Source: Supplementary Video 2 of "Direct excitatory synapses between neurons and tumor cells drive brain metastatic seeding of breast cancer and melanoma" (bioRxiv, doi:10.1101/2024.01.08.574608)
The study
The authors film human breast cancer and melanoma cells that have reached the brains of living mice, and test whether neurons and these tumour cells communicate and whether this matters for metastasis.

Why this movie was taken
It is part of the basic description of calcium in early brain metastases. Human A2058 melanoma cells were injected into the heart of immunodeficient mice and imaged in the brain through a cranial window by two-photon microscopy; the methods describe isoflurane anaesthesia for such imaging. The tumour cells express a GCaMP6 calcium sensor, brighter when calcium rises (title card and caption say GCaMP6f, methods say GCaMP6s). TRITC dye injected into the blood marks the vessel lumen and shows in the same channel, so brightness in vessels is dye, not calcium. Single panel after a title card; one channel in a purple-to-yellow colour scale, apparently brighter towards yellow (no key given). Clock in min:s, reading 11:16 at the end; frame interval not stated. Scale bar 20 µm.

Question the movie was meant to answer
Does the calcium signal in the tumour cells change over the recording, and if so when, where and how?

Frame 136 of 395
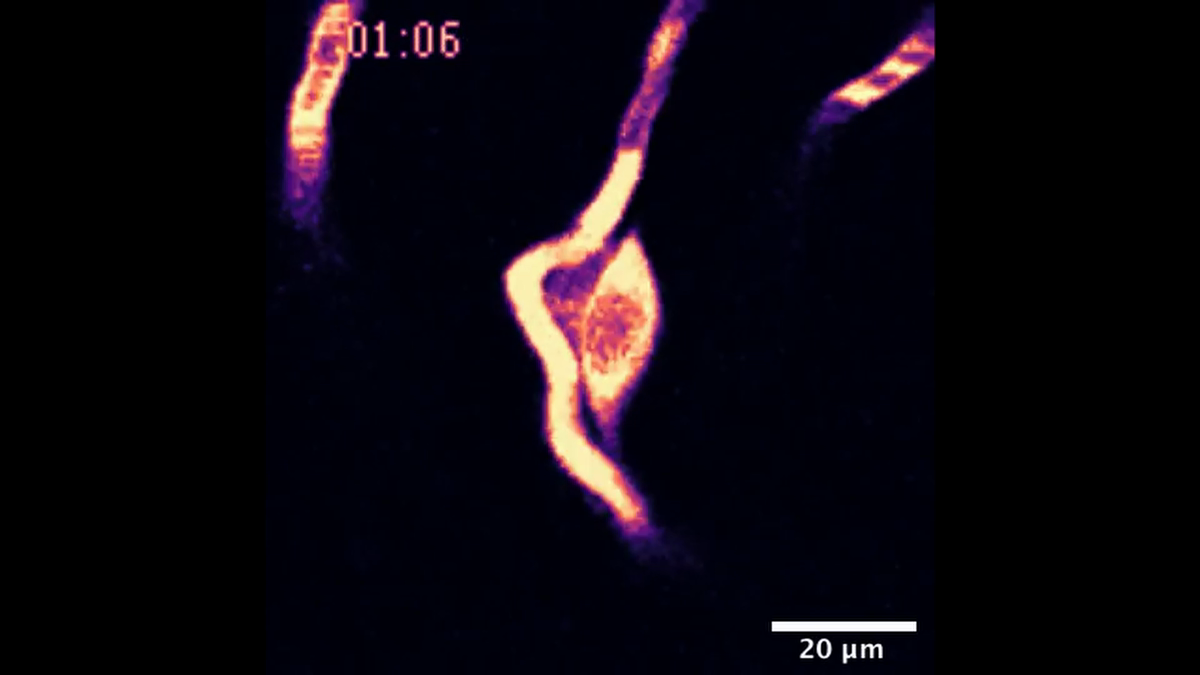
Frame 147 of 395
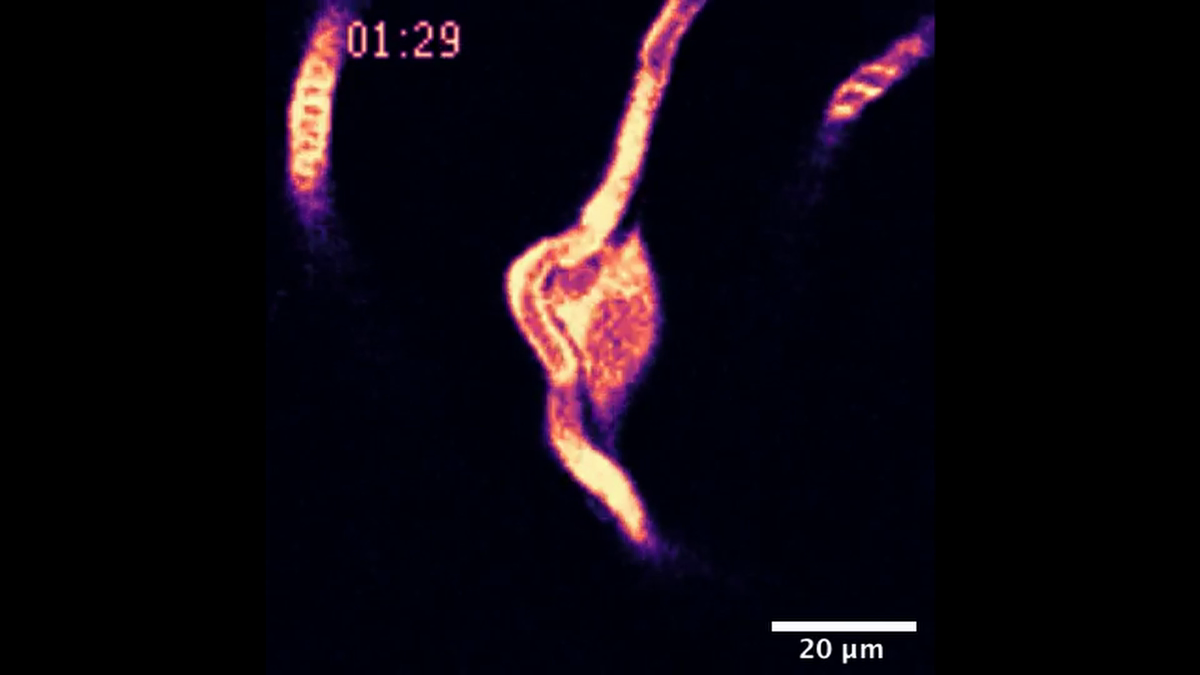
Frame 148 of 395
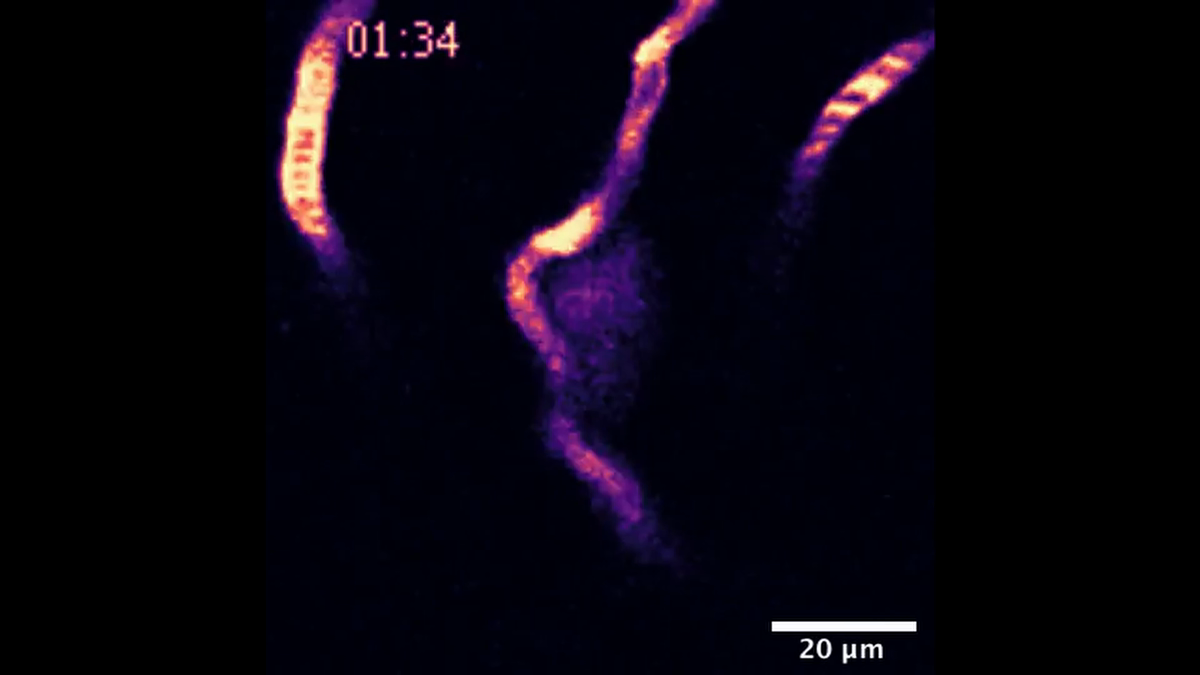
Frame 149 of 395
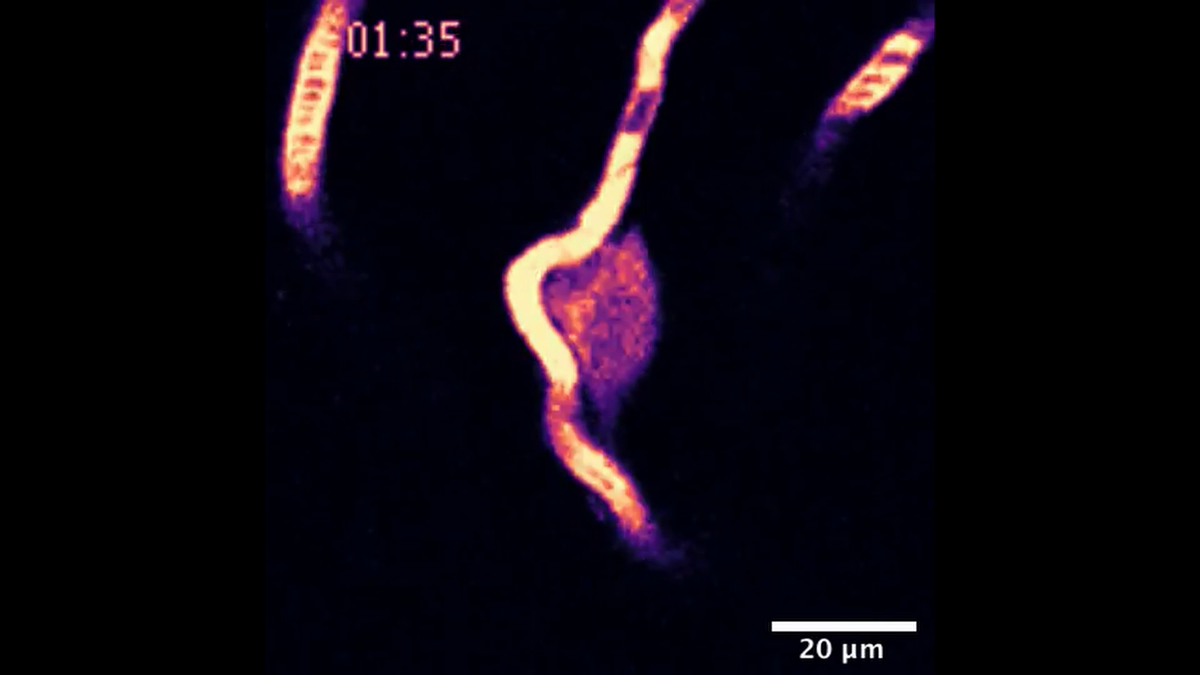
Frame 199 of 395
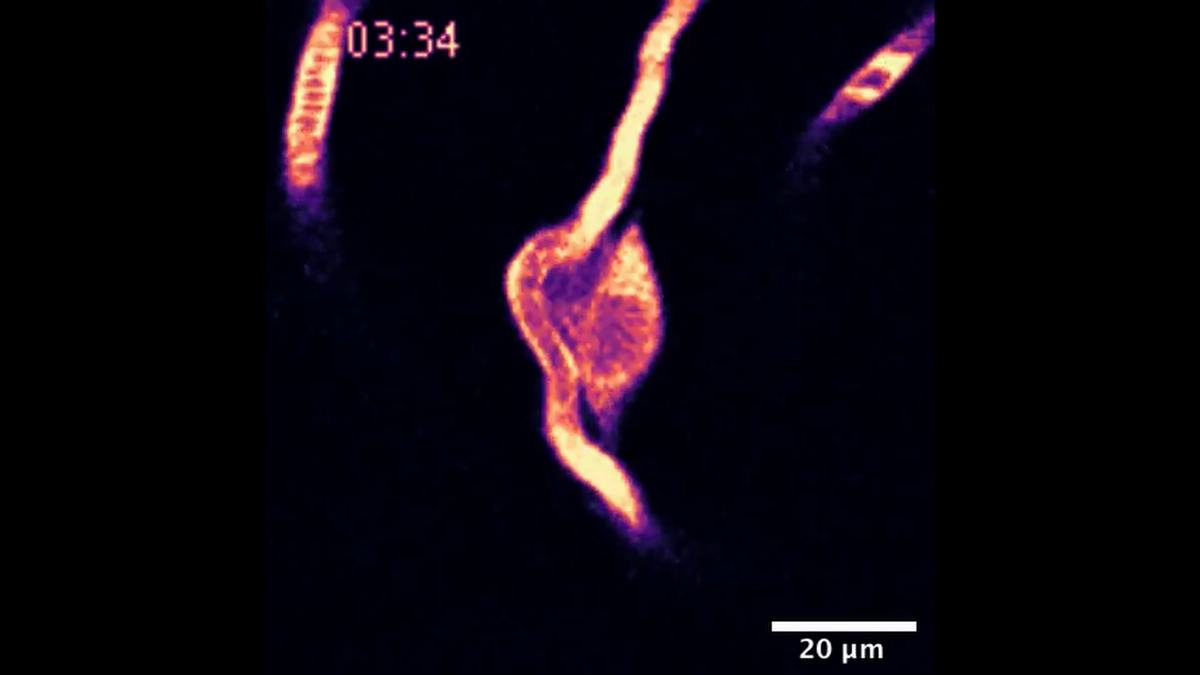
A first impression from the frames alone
One melanoma cell always leads; its vessel-side partner joins only the three near-ceiling rises and never fires alone. Frames show the spindle cell bright up to a sharp border with the partner still dim (136, 269, 271). The partner's cytoplasm is bright later in the first and last shared events (147, 372), and per the notes by 06:27 in the second. Weaker spindle-cell rises stop at the border (199, 203, 214, 327). The fixed order and all-or-none recruitment resemble a one-way, threshold-dependent relay between sister or neighbouring metastatic cells. Gap junctions, a post-division bridge or released ATP could carry it; these are inferences. A common input with a lower threshold in the spindle cell would look the same. Display saturation hides true amplitudes, so the threshold is not measured.

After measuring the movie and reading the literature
One melanoma cell's calcium surges precede its neighbour's
In one pair of touching melanoma cells in a living mouse brain, all three large shared calcium surges began in the outer cell and reached the cell nearer the capillary about 3 to 7 seconds later, but the claimed all-or-none, one-way relay was not shown and its mechanism is untested.

First, what is missing: no raw data, blocker or stimulation is available, so no mechanism, direction of coupling or true threshold can be tested. Everything below concerns one pair of cells in one 11-minute movie.

Two melanoma cells touch in the bend of a brain capillary. The first reader proposed that the spindle-shaped outer cell always leads and that its vessel-side partner joins only the three largest surges, like an all-or-none relay.

The order is seen. Cytoplasm is near the display ceiling in surges, but the nuclei are readable. In 3 of 3 large surges the partner nucleus rises after the leader nucleus, by 6.8, 5.4 and 2.6 s. Changing regions and thresholds gives medians of 6.5, 5.5 and 3.3 s, always positive, although the third can be shorter than one frame. Frames 136-137 and 268-271 show a bright leader beside a dim partner. No large partner surge occurs alone. The three surges are also the leader's largest (nuclear peak 186-224, against 96-125 otherwise), but the range between was never sampled.

The strict border stop is doubtful. In 3 of 4 leader-only rises of similar brightness the partner's lower cytoplasm rose clearly; in one it was almost flat. The rise is flat with distance and the border hardly moves, which favours a real response, but the partner's nuclear rows show no consistent extra rise, so overlap of the leader remains possible. The published partner trace has similar bumps. Rise rate does not separate the classes.

What links the cells is untested. Direct coupling fits (about 55%). One supplementary image shows faint red patch dye in cells touching a filled A2058 cell, which could be dye coupling or GFP leaking into red. Common input to a slower partner would look the same (about 30%), and the paper shows synaptic currents in this line. Three ordered events are few: the same cell would lead all three one time in four by chance. In Video 1, breast cancer cells rise within a few frames of each other with no consistent leader across five events, so the fixed order is not repeated.

Fig. 1e already plots both cells, with the three shared peaks and the leader's extra peaks; the passages read do not discuss order or delay. Initiator and standby cells are known in the fly wing disc, and spread over seconds in astrocytes. What is left as new is the order in 3 of 3 events in one pair: a modest case of a known kind. The decisive test is raw data from many pairs, then stimulating each cell in turn with connexin, purinergic and AMPA receptors blocked.

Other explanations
1. Common input (neuron, astrocyte or vessel) with a slower or less sensitive partner: about 30%. For: AMPA currents in A2058 cells and fewer transients under ketamine/xylazine; Video 1 shows several cells rising within a few frames. Against: lag varies about 3-7 s and the leader has several solitary rises; neither is decisive.
2. Independent firing with chance overlap: about 7%. Against: 3 of 3 large partner events fall on the leader's 3 largest.
3. One binucleate cell or an overlying leader lobe: about 4%. Against: sharp border; partner nucleus stays dim while the leader is near ceiling.
4. Focus or vessel dye: about 4% for the large events. Against: both nuclei become outlined by brightened cytoplasm in all three, while dye flickers frame by frame.
For the SMALL partner rises separately: optical overlap about 40%. For: no consistent extra rise in the partner's nuclear rows. Against: flat profile, little border movement, and almost none in rise 199-203 at equal leader brightness.

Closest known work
Nearest: the source preprint 10.1101/2024.01.08.574608 (opened; Fig. 1e viewed): same cells, same shared and unshared peaks. Left as new: only the 3-7 s order in 3 of 3 events and the uneven small responses, in one pair.
PMC8601605 (passages read): fly wing disc 'initiator' and 'standby' cells joined by gap junctions; the standby cells' distance from a threshold decides whether a spike stays single or spreads. Same idea; different tissue, with model and perturbation.
PMC5640625 (passages read): cultured astrocytes, spread over seconds by gap junctions nearby and ATP farther away. Same time scale; mechanically evoked, not tumour.
PMC5317010, PMC6312409, PMC8107087: abstracts only: local spikes and waves in epithelium, gap-junction waves in cochlea, connexin 43 coupling in breast cancer brain metastasis.
Glioma pacemaker-network work is recalled from memory; searches 21, 26 and 31 did not return the primary paper, so it is a lead only.

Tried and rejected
Rejected: repeated frames; uncorrected drift; lag as an accident of region or threshold; leader rise-rate threshold; strict border stop, though the small rises may be overlap. Tried without result: a wave starting at the border inside the partner (seen only in event 2, overlap not excluded); a fixed leader in Video 1 (none). Cytoplasm timing was set aside as near ceiling. Not possible here: raw amplitudes, blockers, stimulation, z-stacks.

